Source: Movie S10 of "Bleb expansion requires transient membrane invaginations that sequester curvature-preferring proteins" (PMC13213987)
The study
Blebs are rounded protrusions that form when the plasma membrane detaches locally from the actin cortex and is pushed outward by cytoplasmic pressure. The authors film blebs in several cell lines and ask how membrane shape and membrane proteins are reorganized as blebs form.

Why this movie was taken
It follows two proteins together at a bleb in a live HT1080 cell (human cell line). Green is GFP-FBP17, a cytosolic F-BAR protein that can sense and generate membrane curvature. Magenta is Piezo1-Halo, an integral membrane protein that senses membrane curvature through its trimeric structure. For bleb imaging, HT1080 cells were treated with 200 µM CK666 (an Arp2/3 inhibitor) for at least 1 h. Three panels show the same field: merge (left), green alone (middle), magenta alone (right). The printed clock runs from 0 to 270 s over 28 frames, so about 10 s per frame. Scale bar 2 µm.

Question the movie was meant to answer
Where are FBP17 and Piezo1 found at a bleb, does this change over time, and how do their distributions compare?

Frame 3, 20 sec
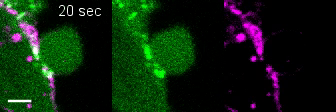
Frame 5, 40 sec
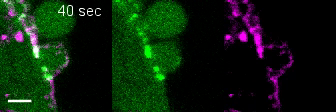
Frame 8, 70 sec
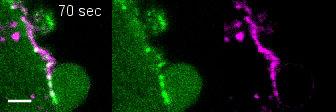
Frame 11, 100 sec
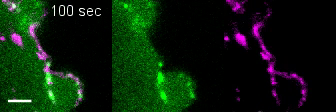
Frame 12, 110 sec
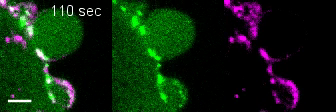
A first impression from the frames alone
Two kinds of bleb base: broken Piezo1 line with FBP17 at the lips, or unbroken line with an FBP17 chain along it. Seen: the first, fourth and sixth blebs open over a gap of up to about 1 µm in the Piezo1 line, and FBP17 concentrates mainly on both sides of the gap. The third, fifth and seventh inflate over a nearly continuous Piezo1 line, and FBP17 forms a chain along the base (partly inherited from the fourth bleb's neck at the fifth). Known: blebs can start by local cortex rupture or by membrane detaching from an intact cortex. Inference: the two patterns may report these two routes, with torn or displaced membrane in one and many anchored tethers in the other. A focal plane cutting the opening at different heights could also produce the difference.

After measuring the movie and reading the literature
Gaps in the Piezo1 line under blebs
At the first frame of inflation, the line of the membrane protein Piezo1 has a gap under three of six blebs in one cell and is closed under the other three, but one closed line opens later and nothing in the movie shows that the two patterns mean two ways of starting a bleb.

The tests that would decide the cause cannot be run: this movie has no z-stack and no actin marker. What can be judged is the pattern.

When a bleb inflates, Piezo1 and the curvature protein FBP17 stay at its base. The first reader saw broken Piezo1 lines under blebs 1, 4 and 6 and unbroken lines under 3, 5 and 7. At the first inflated frame that holds in 6 of 6 blebs: gaps of 0.52, 0.87 and 0.87 µm against none at the same threshold, and the order survives other thresholds. The lines crossed the future gap sites just before. Clipped display levels exaggerate the gaps, and a stricter path nearly closes bleb 1 in its first two frames.

Two parts of the description are weaker. FBP17 sits mainly at the lips in 2 of 3 gapped blebs; in bleb 6 most of the Piezo1-poor stretch carries FBP17. And 1 of 3 closed lines does not stay closed: bleb 3, apparently the bleb of Fig. 4C, opens a 0.43 µm gap 20 s later. The split therefore describes the start of six blebs in one cell, not fixed kinds of base.

Other movies show that bases are made of separate pieces. S12 has one Piezo1 base with a clear dip. In S4 one base goes from a nearly continuous membrane line to blobs with FBP17 puncta. The paper's 3D view of a base shows tubes separated by windows lacking both dye and FBP17 (Fig. 2D). A single section could cross a window or a row of tubes. I favour that account at about 60%, as an inference. Against it are the clean first-frame split, a higher share of closed bases than a rough random-puncta simulation gives (3 of 6 against 10-19%), and FBP17 persisting in bleb 6's gap. S6 shows no clear gap in Cav1.

Rupture versus detachment remains possible but untested. Both routes are established in liposomes, where detached cortices may also rupture later (PMC12139798). The paper shows residual cortex at bases in another cell type (Fig. S5). Local Piezo1 supply may contribute: base Piezo1 falls in bleb 6 and rises in bleb 7, but bleb 4 has a gap without sustained loss.

The source paper describes discontinuous bases but neither sorts Piezo1 bases nor tests initiation routes. What is left as new is small: three gapped and three closed starts, and one bleb where FBP17 and Piezo1 part. Volumetric imaging with a membrane dye and an actin marker would decide what a gap means.

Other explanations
Rupture versus detachment, about 15%. For: 6 of 6 blebs sort cleanly at first inflation, and both routes exist in reconstituted cortices (PMC12139798). Against: 1 of 3 closed lines opens later, 1 of 3 gaps contains FBP17, and residual cortex is shown at bleb bases in Ba/F3 cells (Fig. S5A,B). Late opening does not exclude it, because detached cortices sometimes rupture later. Untested.
Local Piezo1 supply or redistribution, about 20%, may combine with sectioning. For: band Piezo1 falls in bleb 6 (1373 to 905, 754, 701) and rises in bleb 7 (444 to 687, 806, 1030). Against: bleb 4 has a gap with no sustained loss (899 to 846, 1078, 1012), bleb 1 first rises (952 to 1055), bleb 5 hardly changes, and bleb 7 began with the weakest line yet stayed closed.
Clipping, compression or path choice alone, about 5%. They alter widths, but the first-frame split survives thresholds 20-60 and two band widths.

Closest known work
Nearest: PMC13213987 (source, opened): same proteins, discontinuous base signals, separated tubes. Left as new: the gapped/closed split of Piezo1 at first inflation (3 and 3 of 6) and FBP17 in the Piezo1-poor stretch of 1 bleb. PMC12139798 (opened, passages): detachment and rupture as two bleb initiation modes in liposomes, judged by network holes; no Piezo1 or FBP17. PMC9719557 (opened, passages): Piezo1 avoids protrusions and enriches on invaginations; no bleb-base gap in the passages read. PMC9037949 (abstract opening only): cortex rupture in Dictyostelium blebs. Six searches found no Piezo1 gap used as a sign of cortex rupture; search covers titles and abstracts only.

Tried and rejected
My first reading, that there is simply a continuum, was narrowed: a check shows a clean split at the first inflated frame, with later blurring by bleb 3. Channel misregistration rejected. Thin pre-existing Piezo1 as the sole cause is not supported: future gap sites were 72-89% as bright as the rest in blebs 1, 4 and 6, and bleb 7's weaker line stayed closed. S12: bleb A dips to 10-20 against a median of 55-99, nearby cortex stays above 52; bleb B dips only to 26-54. S6: Cav1 beaded, no clear gap at inflation, so gaps are not universal. S4 and S6 were not converted to micrometres.

